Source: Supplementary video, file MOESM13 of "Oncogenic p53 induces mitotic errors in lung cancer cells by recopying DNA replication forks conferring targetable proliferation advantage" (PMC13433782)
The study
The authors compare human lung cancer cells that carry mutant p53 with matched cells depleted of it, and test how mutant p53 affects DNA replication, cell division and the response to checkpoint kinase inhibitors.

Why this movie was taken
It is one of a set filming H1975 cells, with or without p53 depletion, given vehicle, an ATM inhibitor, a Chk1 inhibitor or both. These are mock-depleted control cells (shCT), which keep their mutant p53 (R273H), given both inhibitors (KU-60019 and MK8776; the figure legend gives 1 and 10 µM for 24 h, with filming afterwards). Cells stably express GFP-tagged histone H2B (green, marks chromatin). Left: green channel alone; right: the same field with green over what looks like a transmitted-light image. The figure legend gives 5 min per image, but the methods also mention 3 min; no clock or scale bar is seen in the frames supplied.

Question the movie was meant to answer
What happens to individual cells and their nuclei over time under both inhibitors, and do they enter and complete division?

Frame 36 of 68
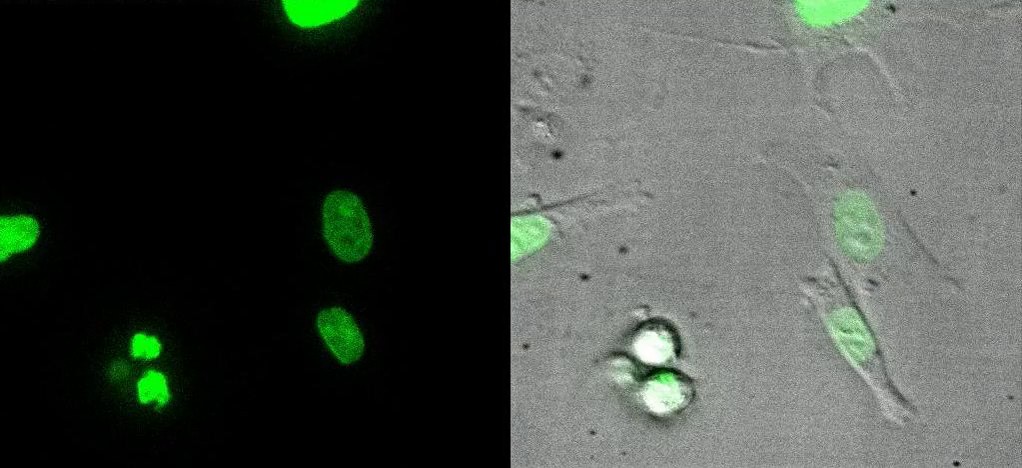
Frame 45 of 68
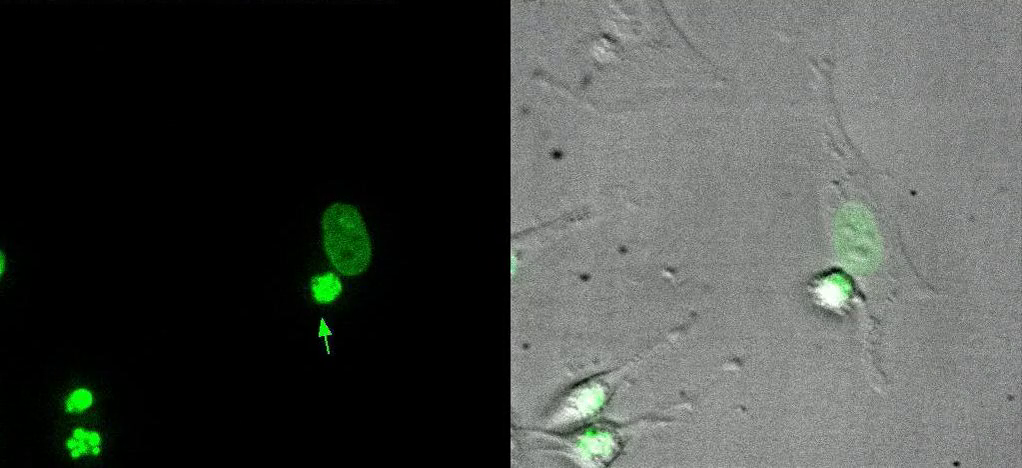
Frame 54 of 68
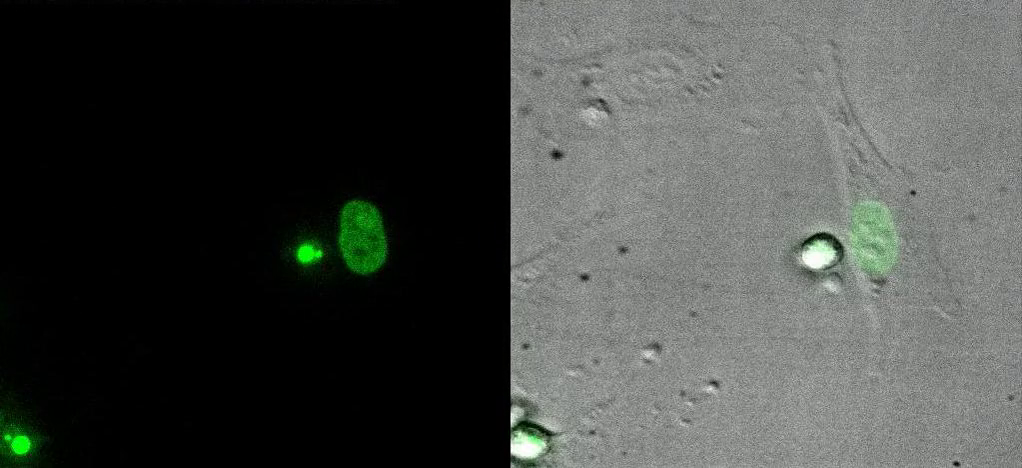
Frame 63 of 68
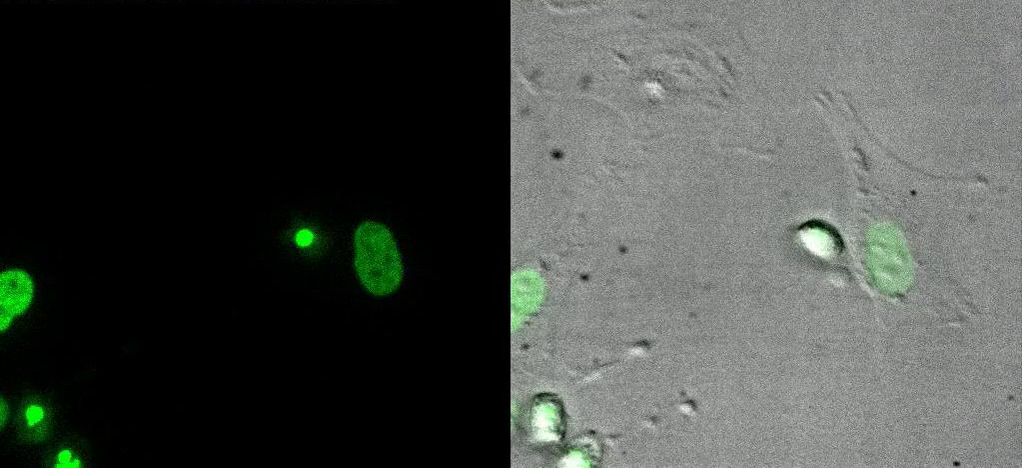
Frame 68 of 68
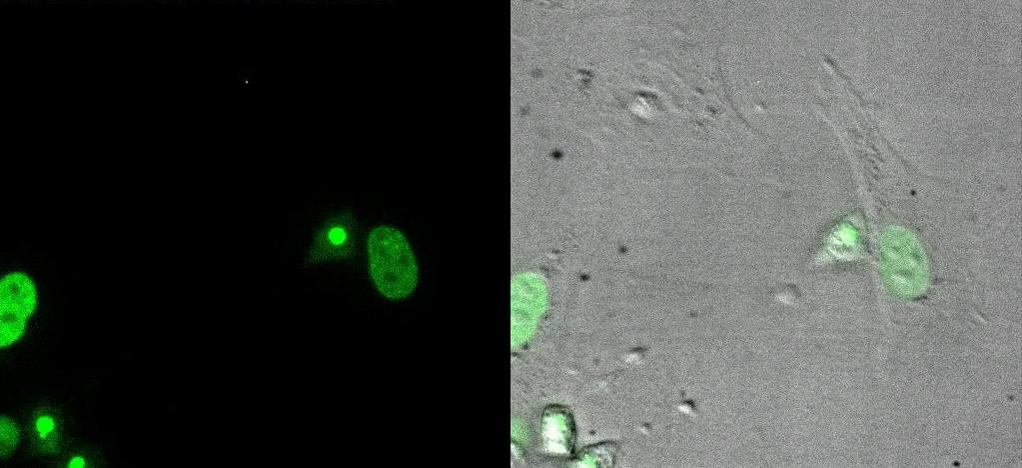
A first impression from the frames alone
Separate chromatin beads appear to merge into one stable sphere, the reverse of fragmentation. Seen: the condensed mass resolves into several smooth round beads (46–48), which gather into a tighter cluster (50–52) and then a single round ball with one satellite (54–60). The satellite is no longer distinct at 62, and the ball then keeps about the same size. Known: apoptotic nuclei usually end as fragments. Inference: beads rounding and joining resembles liquid-like coalescence of collapsed chromatin, perhaps after the envelope fails. Overlap in projection or squeezing by the shrinking cell could mimic it. The presumed lower daughter keeps separate beads for much longer, so beading has at least two outcomes here.

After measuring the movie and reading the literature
Dying cell's chromatin beads end as one ball
In a dying lung cancer cell the condensed chromatin first shows as several round beads and later as a single smooth ball; 3 of 5 beaded or lobed dying cells followed went to one dominant ball, but whether the beads truly fuse could not be tested.

First, what is missing: fusion of beads needs unsaturated z-stacks, summed H2B, FRAP and a lamin marker, none of which these files hold. The two size checks that could be made on the last steps do not show volumes adding up.

What is seen is clear. As the spindle cell dies its nucleus clumps (frame 44), collapses (45) and resolves into about four smooth beads (48). These become a tight cluster (49-52), two main lobes and a small one (53), one ball with a satellite (54-61) and a lone ball (62-68). The cell shrinks to a smooth refractile body meanwhile.

The order recurs in 3 of 5 beaded or lobed dying cells followed: this one, the upper daughter in the same movie and one p53-depleted cell given Chk1 inhibitor in MOESM16, 1 of 5 other movies opened. The lower daughter stays lobed while in view and a MOESM12 cell keeps 3-4 pieces over about nine frames. Only the spindle cell stays a lone ball to the end: the upper daughter's satellite disappears and returns, and small bodies reappear beside the MOESM16 ball. One cell in p53-depleted cells without ATM inhibitor shows that the sequence can occur there; it says nothing on frequency.

The final ball is larger than any bead in 48, which favours joining. But it is no larger than the larger lobe in 53, the area falls by a third in one frame (376 to 247 px; upper daughter 329 to 219 px), and the satellite goes without enlarging the ball. Compaction, overlap or loss from the optical section must contribute. Pyknotic gathering and compaction remains the best reading, about 65%; loss or overlap in depth about 20%. Liquid-like coalescence and envelope failure are untested.

The paper calls these cells apoptotic and plots time to death; no passage found describes beads joining. Supplementary figure images were not viewed, only legend passages. The nearest paper opened, PMC4807926, already shows round clumps giving way to 'a few large roundish masses' in apoptotic H2B-GFP HeLa cells, so 'the reverse of fragmentation' overstates the case. What is left as new is a last stage with one dominant ball in 3 of 5 cells, and sisters that differ: a modest addition.

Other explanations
(1) A lobe or satellite moves behind the ball, leaves the optical section or leaves the cell: about 20% as the main explanation, and likely to contribute to 53-54 and 61-62. For: no enlargement at either step; satellite disappearing and reappearing in the upper daughter; spinning-disc imaging with no stack supplied. Against: the 54 ball exceeds every bead of 48; no shed bead seen in the crops. (2) Beads packed tightly but not fused, unresolved in one section: about 12%. For: lower daughter keeps distinct beads; near-saturated display. Against: smooth outline for 7 frames. (3) Saturation or blooming: about 3%; the same display resolves the beads of 48 and the satellite of 54-61. (4) Liquid-like coalescence after envelope failure is one physical version of the best explanation, not tested; no envelope marker, no FRAP, frame interval unknown.

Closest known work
PMC4807926 (opened), nearest: 4D confocal of apoptotic HeLa H2B-GFP cells; ovoid clumps (stage 3), peripheral round clumps (stage 4), then 'a few large roundish masses' (stage 5) within about 25 min, nuclear volume down to 38%. Same: fewer, larger round masses as the cell shrinks. Left as new: only a last stage of one dominant ball, with sister cells differing; fusion is not named in the passages read there and is not shown here. PMC8508646 (opened, keyword passages): review with nuclear fragmentation as end point. PMC10161002 (abstract only): chromatin condensates with liquid-like properties, not dying cells. PMC2362416 (abstract only): dying cells in which nuclear fragmentation is prevented.

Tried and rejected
Volume conservation: undecided overall, and against at 53-54 and 61-62. Summed intensity: near saturation, and the neighbour nucleus falls in the mask until about frame 53, so the fall from 162110 to 97811 is not used. Bright body in frames 2-19: irregular and touching another nucleus, not counted. MOESM16 second bright body: bitten disc at 1-3, rounder at 10-26, bilobed at 46, no bead stage seen, not counted; it warns that a round outline can change back. MOESM12 preformed balls: no earlier stage seen, not counted. Halo as trigger: timing differs between cells.

